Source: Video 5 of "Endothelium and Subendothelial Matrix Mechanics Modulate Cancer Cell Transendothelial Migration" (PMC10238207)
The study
The authors grow a monolayer of human umbilical vein endothelial cells (HUVECs) on a thin collagen gel, add human breast cancer cells (MDA-MB-231) on top, and image the cells and the gel live to measure the forces between them. They vary the gel (control, high collagen content, porous), the culture time, and RhoA in the endothelial cells.

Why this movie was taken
It appears to be one of a set (Videos 2-6) of tumour cells on the monolayer, cited with the collagen displacement measurements. Which gel or treatment this one shows is not stated. Green: tumour cells, LifeAct-GFP (F-actin). Magenta: endothelial cells, LifeAct-mCherry (F-actin). Red: dye-labelled collagen fibres. Confocal z-stacks, 60x objective. The large panel appears to be the view from above; the right and bottom panels appear to be side views, with lines marking section positions. Printed clock 0 to 270 min; 10 frames, so probably 30 min apart. No scale bar.

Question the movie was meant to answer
How do the tumour cells' shape and position relative to the endothelium and collagen change over time, if at all, and do the collagen fibres move?

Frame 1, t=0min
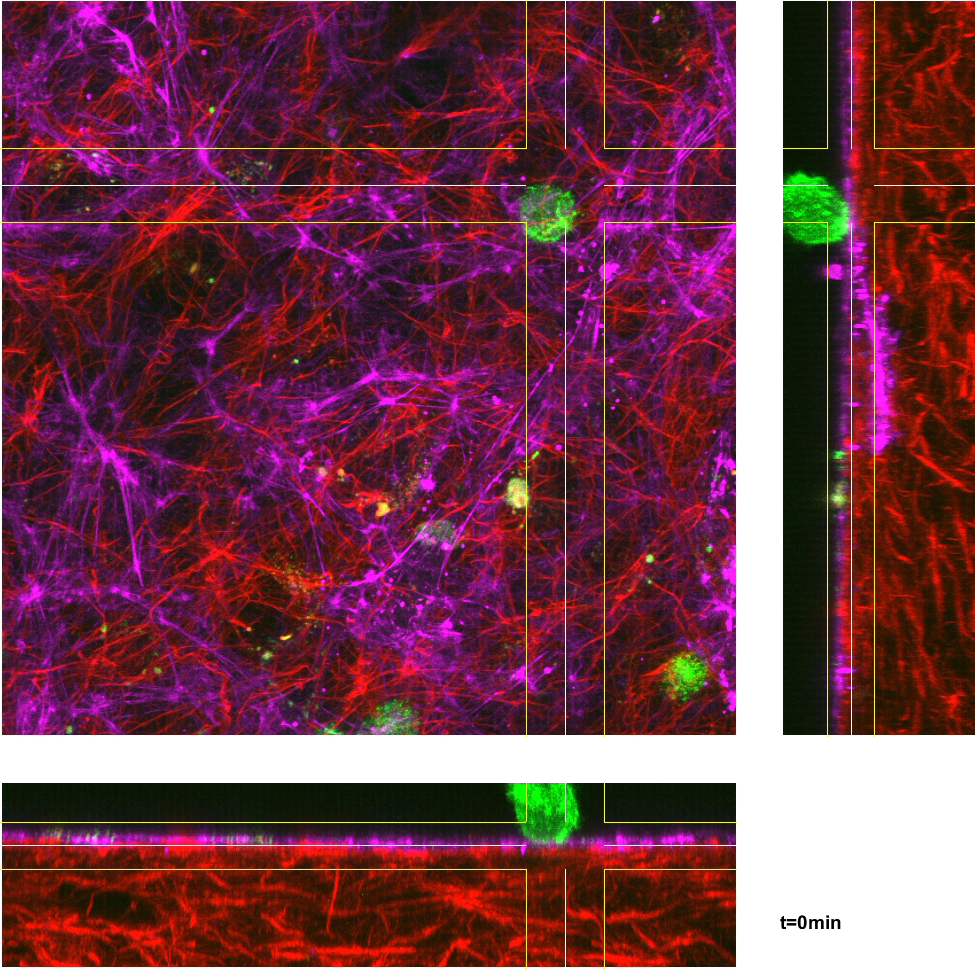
A HUVEC monolayer stands in for a vessel wall here, with its basal side anchored to a collagen gel that serves as the matrix beneath. Actomyosin contraction, promoted by RhoA, tensions the endothelial cells' junctions and, through integrin adhesions, pulls on the collagen. A tumour cell leaving the blood must adhere to the apical surface, breach or part this sheet, and enter the matrix. LifeAct shows F-actin in both cell types, so the movie can test whether the tumour cells change shape or depth, and fibre displacement can reveal who pulls or pushes.

At the start, the sectioned MDA-MB-231 cell is still round and sits almost entirely above the endothelium, its base touching the thin actin layer. It has not visibly spread or crossed, which suggests early attachment with little traction of its own. The HUVECs already look contractile: long stress fibres converge on star-like actin foci, and some collagen bundles beneath also gather into radiating clusters, probably from earlier endothelial pulling, although uneven gel assembly could contribute. In one side view, away from the tumour cell, a second, brighter layer of endothelial actin lies within the collagen about half a tumour-cell diameter below the sheet, which continues above it. Some endothelial material has therefore already entered the gel or been buried there. Other tumour cells appear as rounded, speckled profiles; their depth is unclear from above.

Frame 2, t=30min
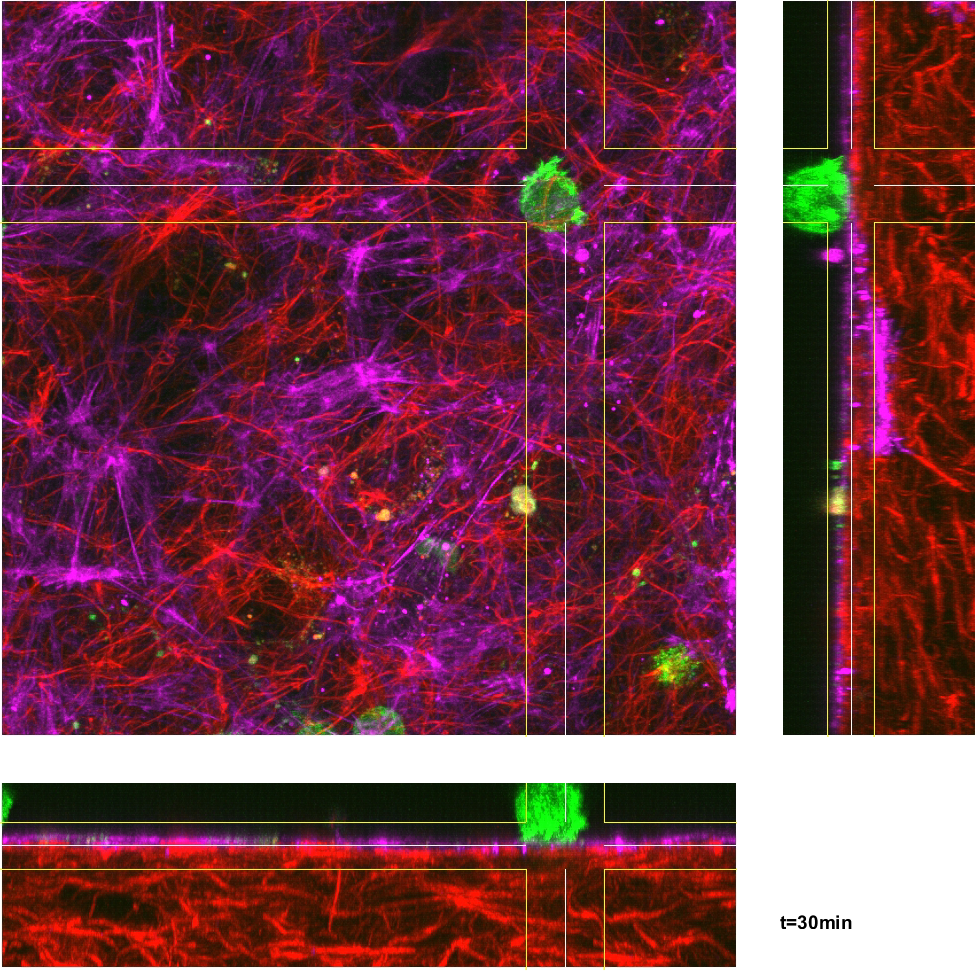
The sectioned tumour cell has started to polarise and grip the endothelium. Its smooth outline now carries a jagged, F-actin-rich protrusion on one side and a smaller one nearly opposite, and its body has shifted slightly toward the larger. In side view its base is broader and flatter, with a lip spreading along the endothelial surface. Arp2/3-driven actin assembly, probably under Rac control, would produce such ruffles, with integrins or other adhesion receptors anchoring them. The cell still sits on top, with no actin extending into the collagen, so this is spreading or probing rather than crossing.

The HUVECs remodel much more widely: several stress-fibre bundles and star-like foci have dispersed while others have formed, including far from the tumour cell, so this turnover probably reflects their own contractility. Yet the main collagen bundles keep nearly the same layout. Any new pull over these 30 minutes is therefore small, or balanced across the sheet. The layer of endothelial actin within the gel persists, with the sheet still above it.

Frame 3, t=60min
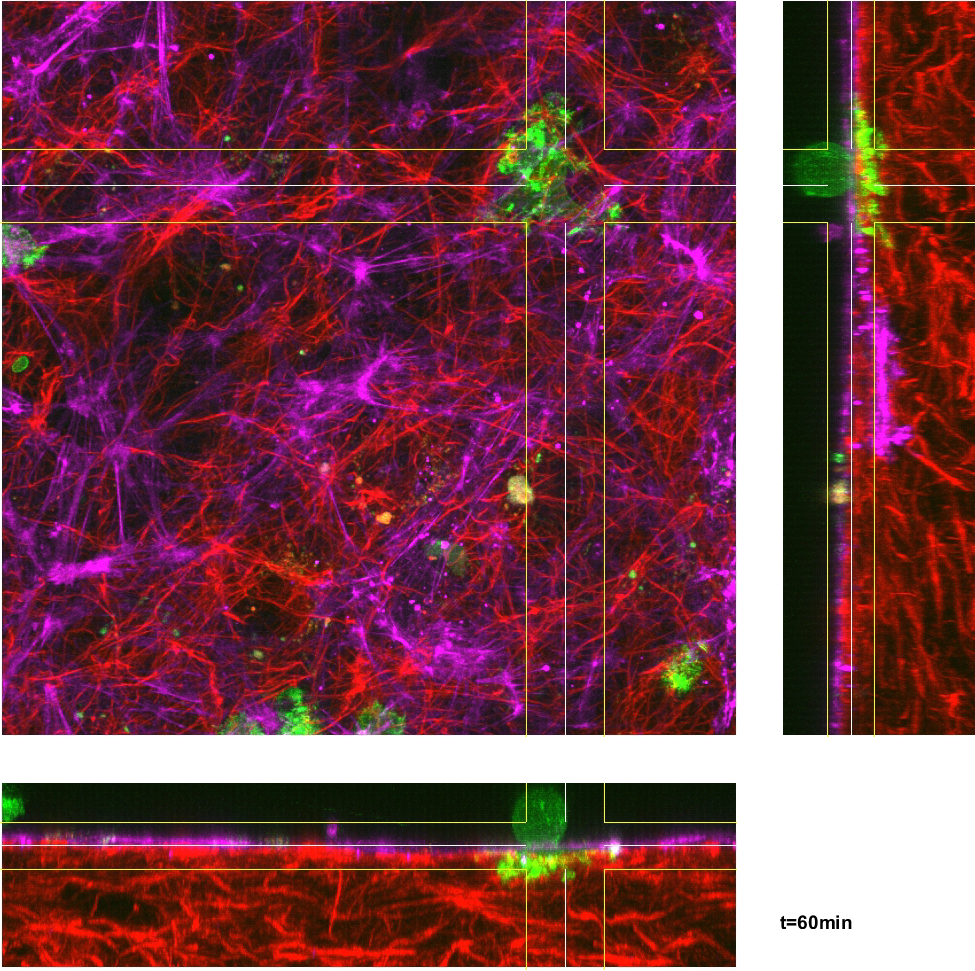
The sectioned tumour cell has begun to cross through a small opening in the endothelium. HUVEC actin is missing from a sharp-edged oval directly under the cell body, about half as long and a third as wide as the round cell, with endothelial actin bundles along its margin. Both side views show tumour F-actin beneath the sheet, as a ragged layer wider than the body, while a rounded body remains above. The cell has evidently passed its actin-rich front through the gap and spread on the gel underneath, where collagen-binding integrins probably offer firm anchorage. Its front reaches about half a cell diameter below the sheet. Whether the gap lies between or through HUVECs cannot be told without a junction marker. From above, the compact outline has become a lobed, branching footprint. The body's actin is now much dimmer than the base, consistent with assembly shifting from the cortex to the invading front. Some tumour cells at the field edges have also spread into irregular shapes.

HUVEC actin keeps reorganising, with a bright new focus near the crossing cell. The collagen now moves too: on the far side of the field, many fibres slide together by up to about a tenth of a round cell's diameter, while deep fibres stay almost still. That points to endothelial traction rather than to the distant crossing cell, around which no distinct inward pull stands out. The gel surface is slightly lower beneath the cell, but also to one side of it, so the cell need not be the cause.

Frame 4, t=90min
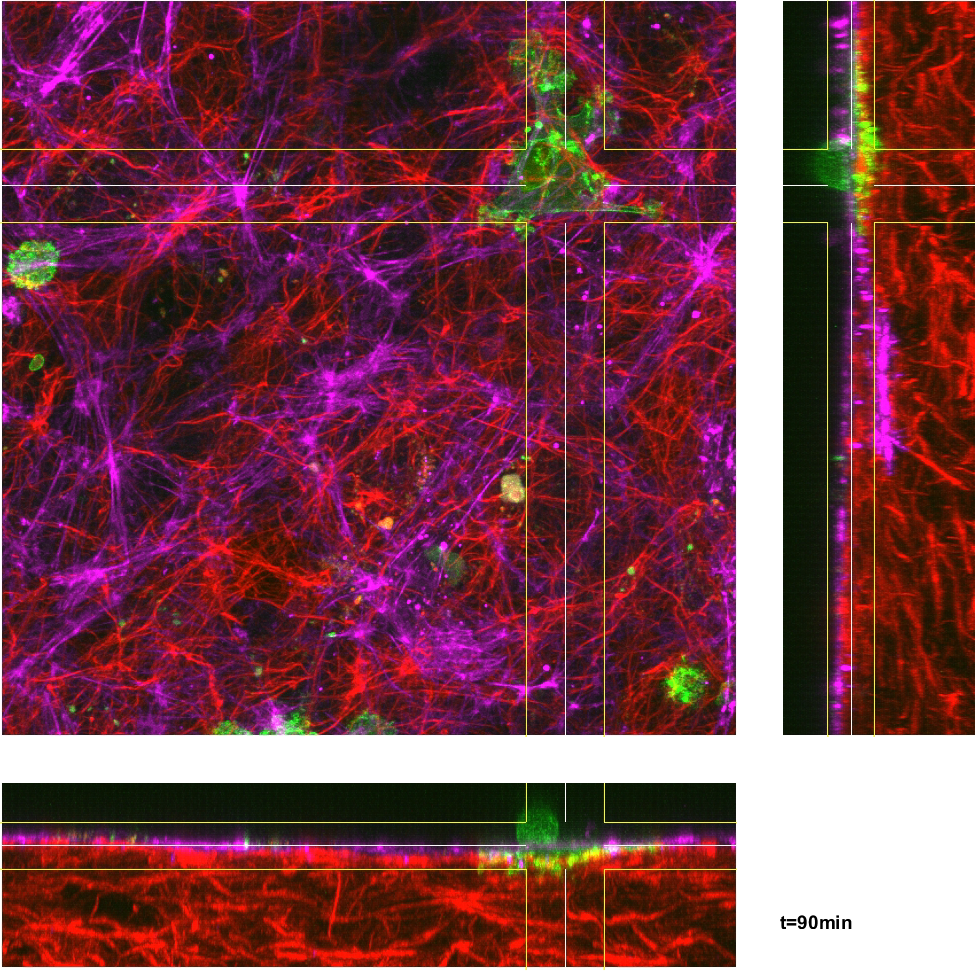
The crossing tumour cell is moving more of itself through the endothelial gap and spreading sideways rather than digging deeper. The gap has lengthened to about two-thirds of a round cell's diameter but stays about a third as wide. A ring of tumour F-actin lines it, so the remaining body appears to squeeze through a narrow, actin-bordered opening. In side view the rounded body above has shrunk, while the F-actin beneath reaches further along the gel surface at slightly less depth than before. From above, the footprint has extended new lobes well beyond its earlier edge, although the most distant could belong to a second cell. Taut, inwardly curved actin bundles now span one margin, typical of myosin-tensioned cables between adhesions, so the cell probably now grips collagen and can pull its remaining body through. Endothelial actin also appears as rounded beads above the sheet beside the body, perhaps lifted or blebbing as the cell spreads below.

HUVEC foci keep reforming: one has drawn out into a spindle with radiating fibres, and a new one has condensed elsewhere. A larger patch of the sheet with no tumour cell in it has also lost detectable actin, so HUVECs may thin or open on their own. The fibres far from the crossing cell have slid a little further in the same direction, up to about a fifth of a cell diameter since the start, although the bundle pattern is preserved.

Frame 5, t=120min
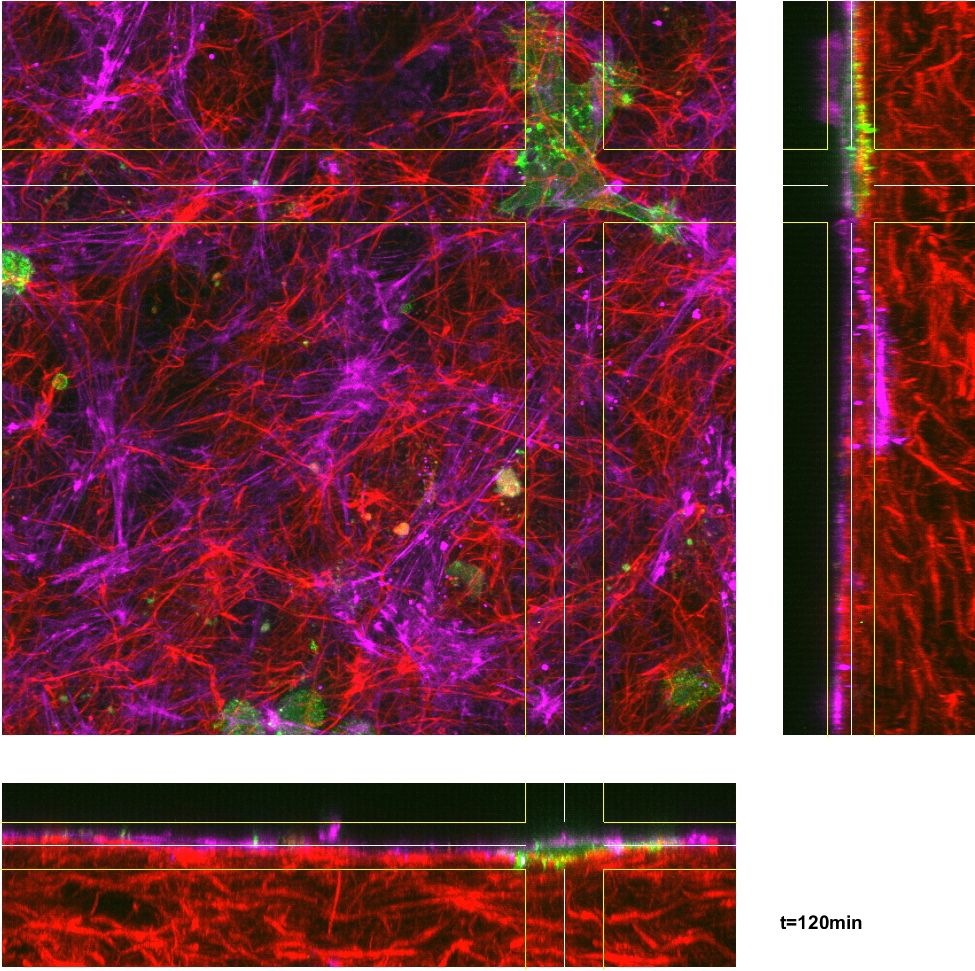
The tumour cell appears to have brought its remaining body under the endothelium, completing its crossing within this half hour, and the HUVECs have closed the gap behind it. The rounded body is gone from both side views, the tumour F-actin ring has disappeared, and HUVEC stress fibres now run across the place where the opening was, above the tumour cell. From above, the footprint has filled in to a broad, continuous sheet, as expected if the body's volume flattened into it. Myosin contraction behind adhesions to collagen probably helped pull it through. The cell gets no deeper; its lowest F-actin has in fact drawn back toward the gel surface. Instead, it extends a thick arm sideways with an F-actin-rich tip, suggesting migration between endothelium and gel. The endothelial beads over the cell have merged into an elongated column of rounded bodies above the sheet, perhaps blebs or a fragment displaced during the crossing.

HUVEC foci again loosen and reform, and the tumour-free patch that lacked actin is covered again, so the sheet readily reseals. One collagen cluster beside the foci looks somewhat denser, possibly from local endothelial pull, but most bundles barely move in this interval.

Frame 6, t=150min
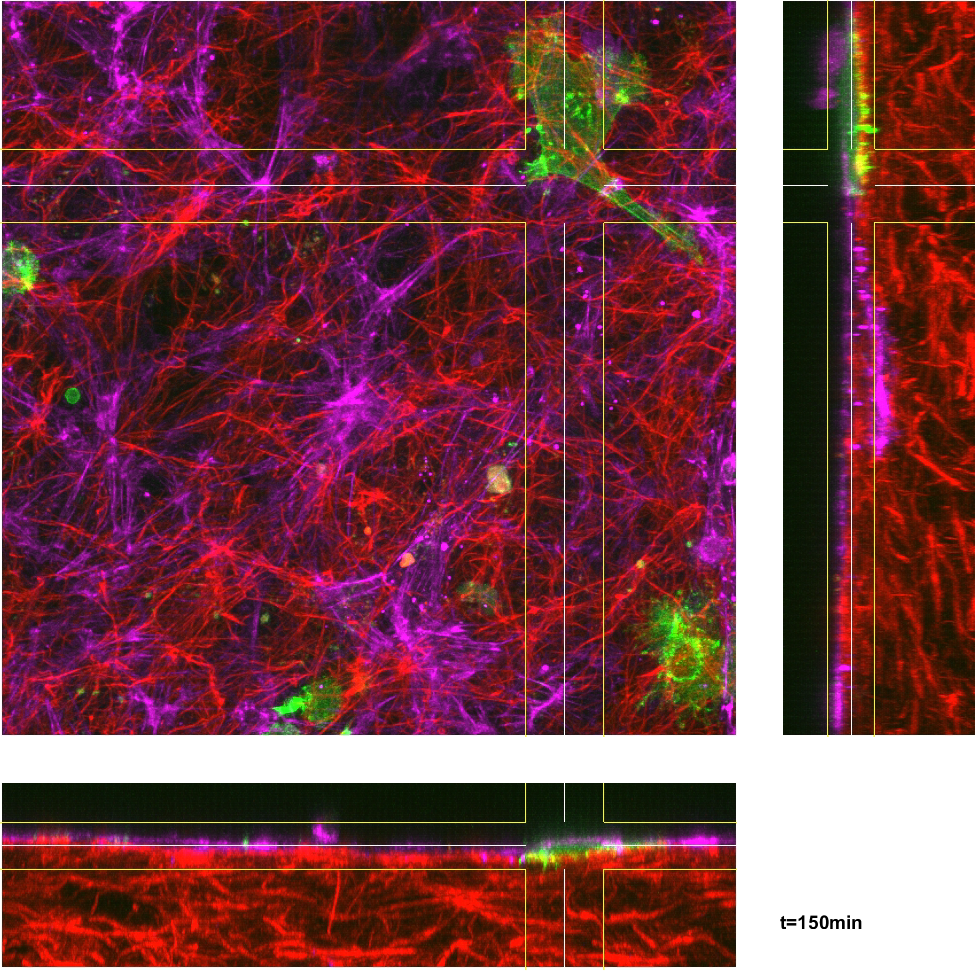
The crossed tumour cell is now organising for migration under the endothelium. Its arm has lengthened into a straight process with parallel F-actin bundles, while one corner of the body near the arm's base has pulled in and the opposite end has spread into smoother, rounded lobes. Tensioned bundles anchored at adhesions would explain this, though opposing lobes leave its direction unsettled. No rounded body has reappeared above the sheet, supporting completed crossing, and its brightest basal actin still overlaps the uppermost collagen without going deeper.

A second tumour cell, away from the sections, has abruptly spread from a compact speckled profile into a spiky, radiating footprint around an F-actin ring. This resembles the first cell's footprint when it began crossing; the ring may mark a constriction or the edge of a body still above, but its depth is unseen.

HUVEC bundles have tightened into a sharper focus near the first cell and rearranged elsewhere, yet the main collagen bundles stay put.

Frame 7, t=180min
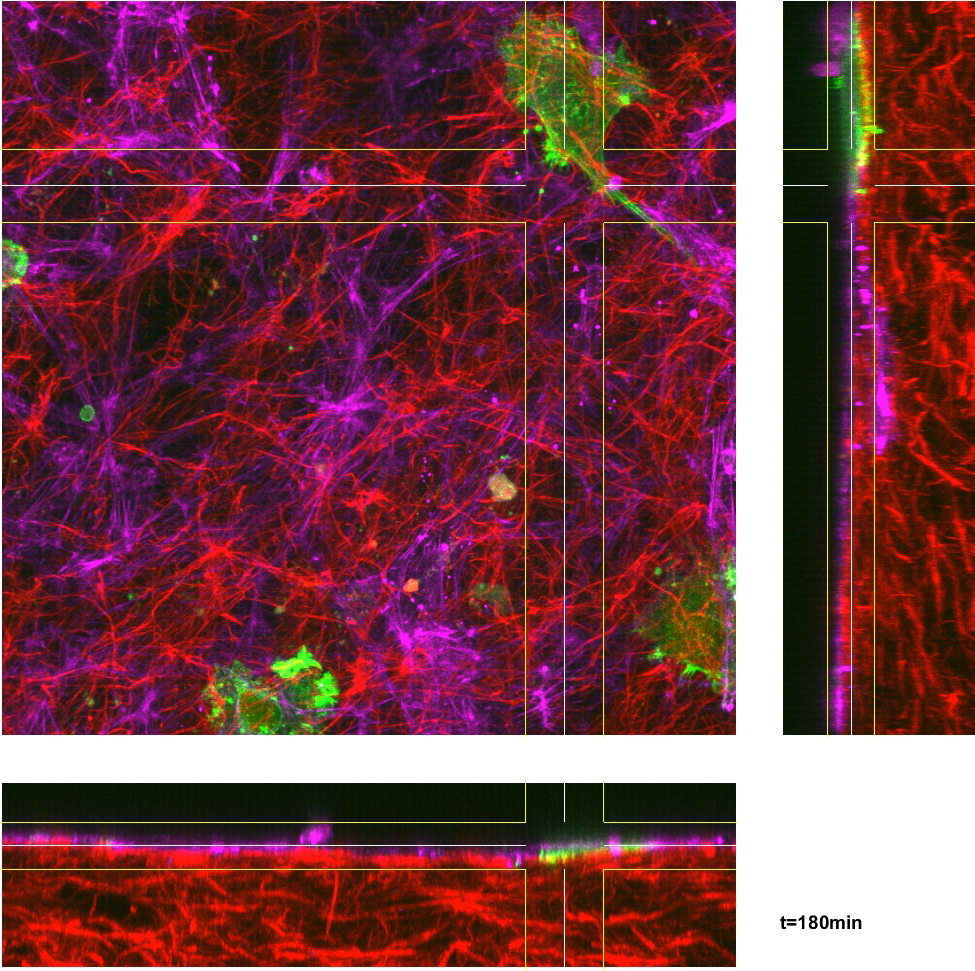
The first tumour cell is resolving its polarity beneath the endothelium: the broad body now looks like the front and the arm more like a tail. The body has widened away from the arm into a ragged edge, while the arm has thinned without lengthening, its tip has dimmed and the nearby corner has drawn in. Small F-actin remnants beside that corner suggest detachment under myosin tension. My earlier reading of the arm as a leading process is therefore weakened. In the side views the cell stays flat on the collagen.

The second cell has lost its F-actin ring and become a smooth, dimmer sheet with ruffles at its margin, much as the first did on completing its crossing. At the lower edge, a group of at least two tumour cells has now engaged the sheet. One has opened into a speckled footprint around an F-actin ring, and a sharp-edged hole in the HUVEC actin, about half a round cell's diameter across, has appeared exactly inside that ring. Because tumour F-actin extends beyond the hole, this cell is probably crossing as the first did. Its neighbour has bright ruffles but no hole of its own yet. No side view tests the depth of the second cell or of this group.

HUVEC foci loosen and re-form again, while the main collagen bundles hold position.

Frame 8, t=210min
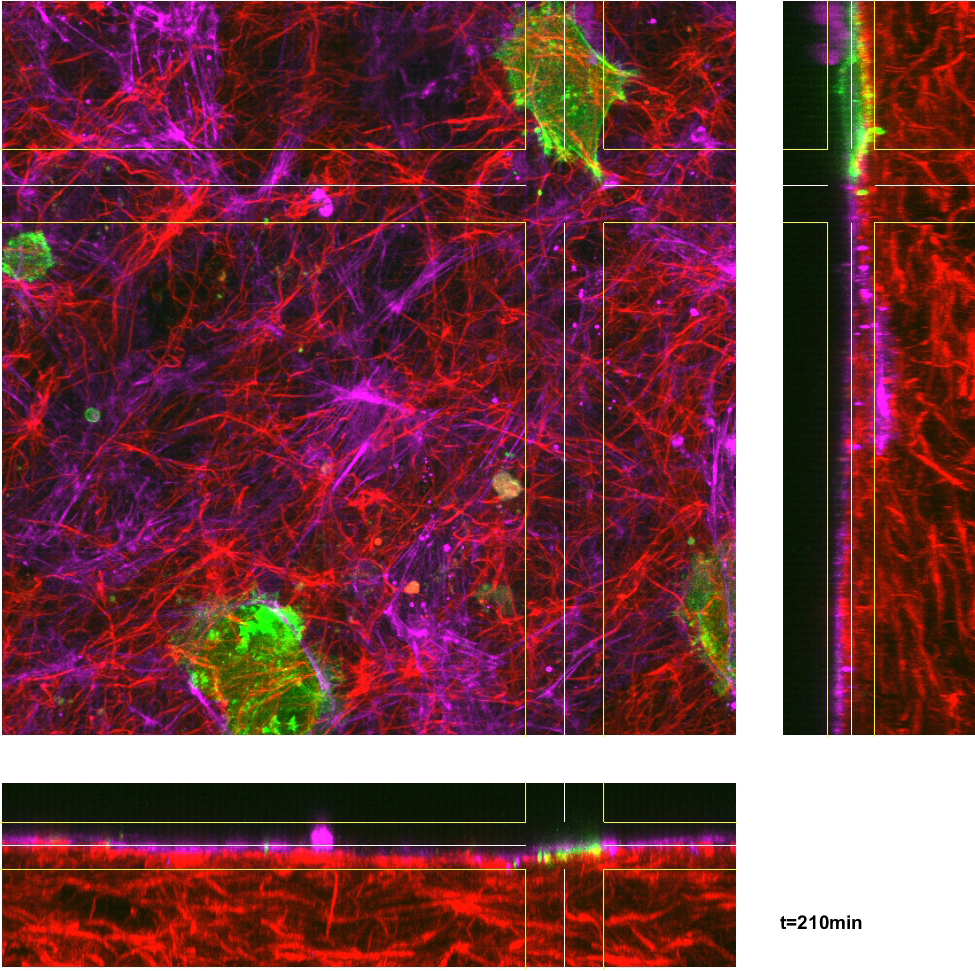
The endothelium has opened abruptly around the tumour cells at the lower edge. The small hole has grown about fourteen-fold in visible area in half an hour, from half to about 1.7 round-cell diameters across. Dense HUVEC actin cables now curve along its rim, and tumour F-actin fills it with bright ruffles. Fainter tumour F-actin reaches beyond the cables, suggesting spreading beneath the sheet, although no section tests its depth. A taut, rounded rim suggests HUVEC tension helps pull the gap wider, but tumour pushing could do so too. With MDA-MB-231 cells on HUVECs, earlier live imaging also saw small junctional holes become large ones that the tumour cell occupied (PMC4183660).

The first tumour cell has retracted its arm, so that arm was indeed a tail. Its body is now compact and pointed, with F-actin bundles along inwardly curved edges, as when myosin tension pulls between the remaining adhesions. Its opposite side now runs into the field edge, so any advance there cannot be judged. In side view it stays flat on the collagen. The second cell has drawn its free margin back by about half a cell diameter toward the field edge, leaving a narrow visible strip.

One HUVEC focus has dispersed while another has tightened into a fan, and an endothelial body already standing above the sheet has rounded up and brightened. Collagen between the growing gap and the second cell has shifted slightly, by under a tenth of a cell diameter, toward that cell; elsewhere the bundles stay in place.

